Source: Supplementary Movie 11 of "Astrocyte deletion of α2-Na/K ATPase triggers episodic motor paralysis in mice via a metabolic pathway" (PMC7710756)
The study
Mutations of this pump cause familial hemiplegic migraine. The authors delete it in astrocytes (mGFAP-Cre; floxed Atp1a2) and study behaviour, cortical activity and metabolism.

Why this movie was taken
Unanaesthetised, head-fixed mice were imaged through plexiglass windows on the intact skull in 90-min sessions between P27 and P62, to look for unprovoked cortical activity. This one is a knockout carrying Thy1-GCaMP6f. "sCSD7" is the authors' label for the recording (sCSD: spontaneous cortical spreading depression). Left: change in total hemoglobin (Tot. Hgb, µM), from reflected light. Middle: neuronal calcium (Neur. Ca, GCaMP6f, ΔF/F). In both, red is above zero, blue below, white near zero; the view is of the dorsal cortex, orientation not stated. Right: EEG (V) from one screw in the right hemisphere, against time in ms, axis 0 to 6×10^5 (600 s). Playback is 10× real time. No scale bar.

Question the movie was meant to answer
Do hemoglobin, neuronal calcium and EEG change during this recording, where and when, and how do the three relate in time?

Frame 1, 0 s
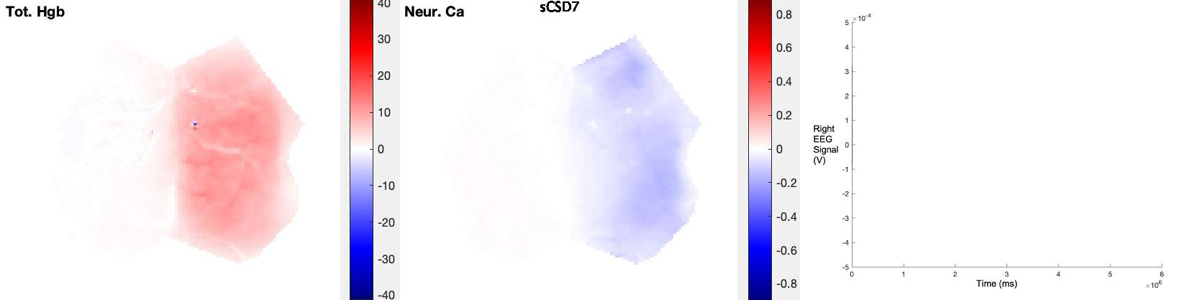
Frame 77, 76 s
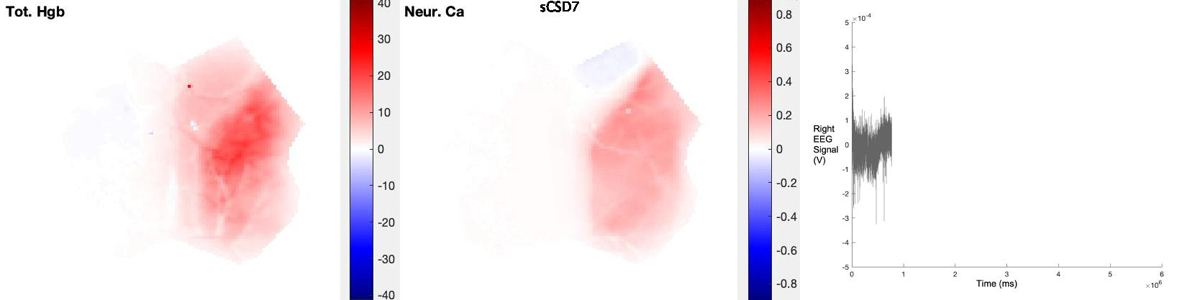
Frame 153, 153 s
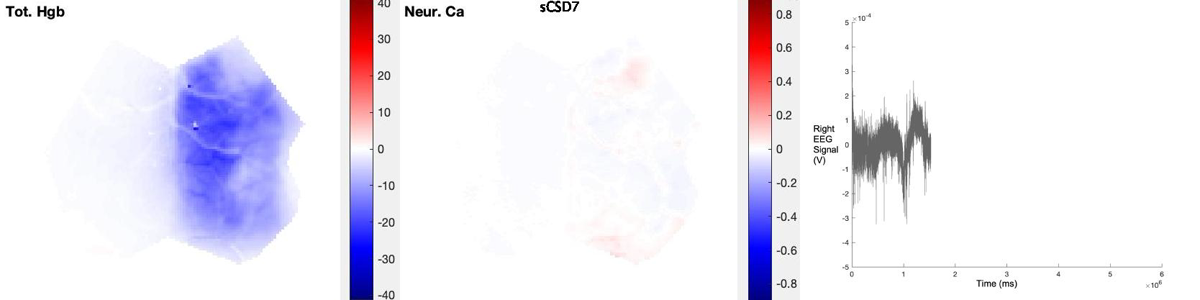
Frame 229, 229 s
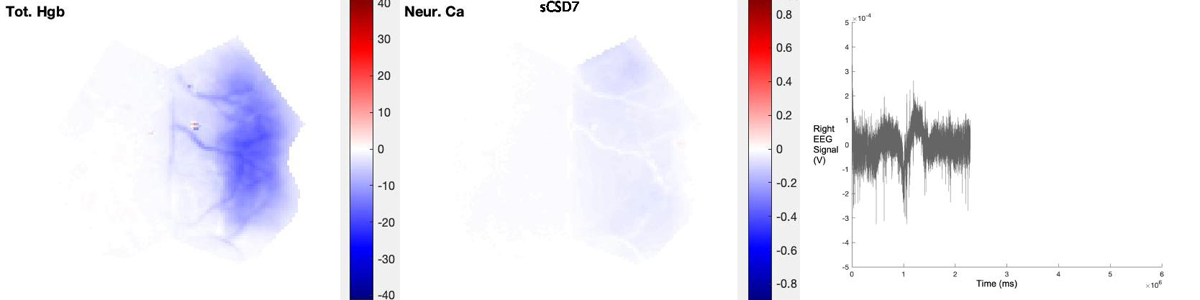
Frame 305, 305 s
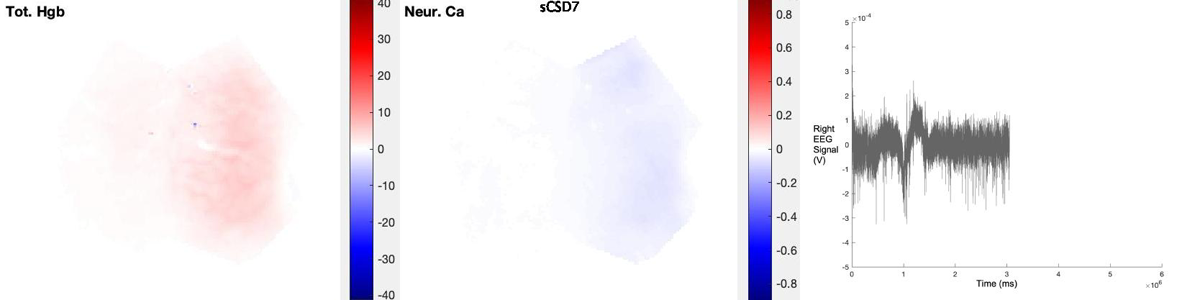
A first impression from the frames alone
The wave appears at two separate lateral sites about 25 s apart, before the first front reaches the second site. Seen: neuronal calcium rises at one lateral site at about 25 s. By 51 s a second, small positive patch sits farther along the edge, still separated from the first by cortex at the opening level. The two then merge into one front. My earlier notes record the same two places and a similar delay in sCSD5, which has the same window outline and vessel pattern. Inference: either one wave runs in cortex outside the window and enters twice, or there are two susceptible foci. A repeated place and delay favours a fixed hidden origin or conduction path over chance. If the origin is fixed, loss of astrocytic α2 would expose a local hot spot rather than make all cortex equally likely to ignite.

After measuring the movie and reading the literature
Two entry points, probably one hidden brain wave
In two recordings of one mouse, a spontaneous wave of brain depolarisation appeared at one spot on the side of the imaged area and about 22-26 seconds later at a second, most likely because one wave ran partly out of view, although no model tested here reproduces this exactly.

A spontaneous wave of spreading depression in an astrocytic α2-Na/K-ATPase knockout seems to enter the imaged cortex at two lateral places. The boldest claim I keep is narrow: in 2 of 2 recordings of this mouse that show the onset, neuronal calcium rises at a second lateral point before the visible front reaches it. It cannot be tested in sCSD6, which starts mid-wave, and was not seen in the one other mouse whose onset I could view (sCSD3).

The delay is 21.9 s in sCSD7 and 25.6 s in sCSD5, over about 2.7 mm. The second rise is far above noise. But the separation is short, 3.4-5.3 s and about 2 s, and vanishes at 10% of peak. The cortex between is rising in step with the second point by 45-51 s; it merely opened lower on the colour scale.

The cause is untested, because the cortex that would decide it lies outside the window. I favour one wave, travelling partly out of view past a notch in the mask. The earliest pixels sit on the mask edge, the front runs forward at the notch and inward beyond it, and the delay is of the order expected from conduction.

Several measurements go against this. Uniform single-source waves reach the second point 3-5 s late. Hidden lateral cortex 1.2-1.5 times faster reduces that error, yet no version reproduced the local arrival minimum, and 1.5 times worsens the overall fit in sCSD5. Between-site speed in sCSD7 is above any local velocity sampled. Two-source fits are better, with errors of about 1 s. In three of four fits the second source starts 11-51 s before the first and lies several millimetres out, which resembles a broad incoming front; in one it starts with the first, as a real second focus would. A hidden second focus is therefore less likely, not excluded.

The first entry repeats within about 0.04-0.24 mm between events. That hints at a fixed origin or path in this mouse, but both entries fall on the same bulge of the mask, so the window itself may choose the place. Two events in one animal, without control waves, cannot show that α2 loss exposes a hot spot.

The paper tabulates the posterior-lateral start for both events and shows them; I found no mention of a second entry. Non-concentric waves are known in mouse cortex, and stereotyped spontaneous waves in Scn1a mice. This is probably an ordinary wave seen through an irregular window.

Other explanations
A. A second, separate focus (about 15%). FOR: two-source RMSE 1.02-1.09 s in 2 of 2 events, against 1.5-2.3 s for one source; corner error falls to between -0.07 and -0.76 s. In one of four fits (sCSD7, 20% threshold) the second source sits about 2 mm outside the window and starts at the same time as the first (13.98 against 13.78 s), which is a true second-focus reading. AGAINST: the model has three extra parameters; in the other three fits the second source starts 11-51 s BEFORE the first and lies about 3-6 mm out, once at the search bound; position and time disagree between thresholds. This looks more like a broad incoming front, but does not exclude a hidden second focus. Foci at the two visible spots themselves are not supported by any fit.

B. Extended or deeper lateral origin giving a broad front: a variant of the preferred explanation; not separable and could be what the two-source fits describe.

C. Display or rim effect as the whole explanation (about 10%). FOR: opening levels differ by 17 (sCSD7) and 9 levels (sCSD5); no separate frame at 10% of peak; in sCSD5 separation only 1 frame at most thresholds; 5x5 smoothing and low rim signal. AGAINST: half-peak and 20% arrival, free of opening level, keep the minimum in both events.

D. Locally slow cortex at the notch (about 5%). AGAINST: 5.0-5.3 mm/min there, not slower than elsewhere.

E. Re-windowed copies of one event: rejected; EEG and edge profiles differ.

F. Fixed hot spot in this mouse: open. Entry agrees in 2 of 2 events, but both entries are on the same convex part of the mask, so the mask may fix the place. Same animal, same age bin (P27-30).

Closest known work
Nearest: PMC7393358 (opened): induced CSD in mice spreads non-concentrically; only 12% of 65 waves had uniform direction. Same: non-circular fronts in smooth cortex. Differs: induced, no two-point entry from hidden cortex. Left as new: only this timing in 2 events of one knockout.
PMC7710756 (opened, source): reports posterior-lateral spread in the same events, not the second entry.
PMC6952313 (opened): spontaneous CSD in Scn1a L263V mice consistently visual to motor; electrodes only.
PMC10445687 (opened): 159 of 160 isolated spontaneous SDs in Scn1a-deficient mice seen posterior first; stereotypic generation proposed; cites barrel cortex as a known susceptible zone. Electrodes, other gene.
PMC9392331, PMC13607438: search results only (CSD after Na/K-ATPase inhibition plus sensory stimulation; multifocal SD from seizures); not opened. The second is relevant to rival A.

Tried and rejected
Half-peak, 20%, fixed-rise and zero-crossing arrival maps were compared. Single isotropic, single anisotropic and two-source fits, and a hidden fast-lateral zone on a coarse grid. Anisotropy left the corner 3.7-4.9 s late. Hidden speeds of 2-3 times overshot the corner and fitted worse. No hidden-speed model gave the corner minimum. I did not print the two-source edge profile, and did not run a penalised model comparison. Hemoglobin gave spurious edge times (9 s, 459 s) and my crop cut off the lateral tip, so it is uninformative. First script failed on a missing module. My earlier draft put the single-wave reading at 85% and omitted the missing minimum; I lowered it.

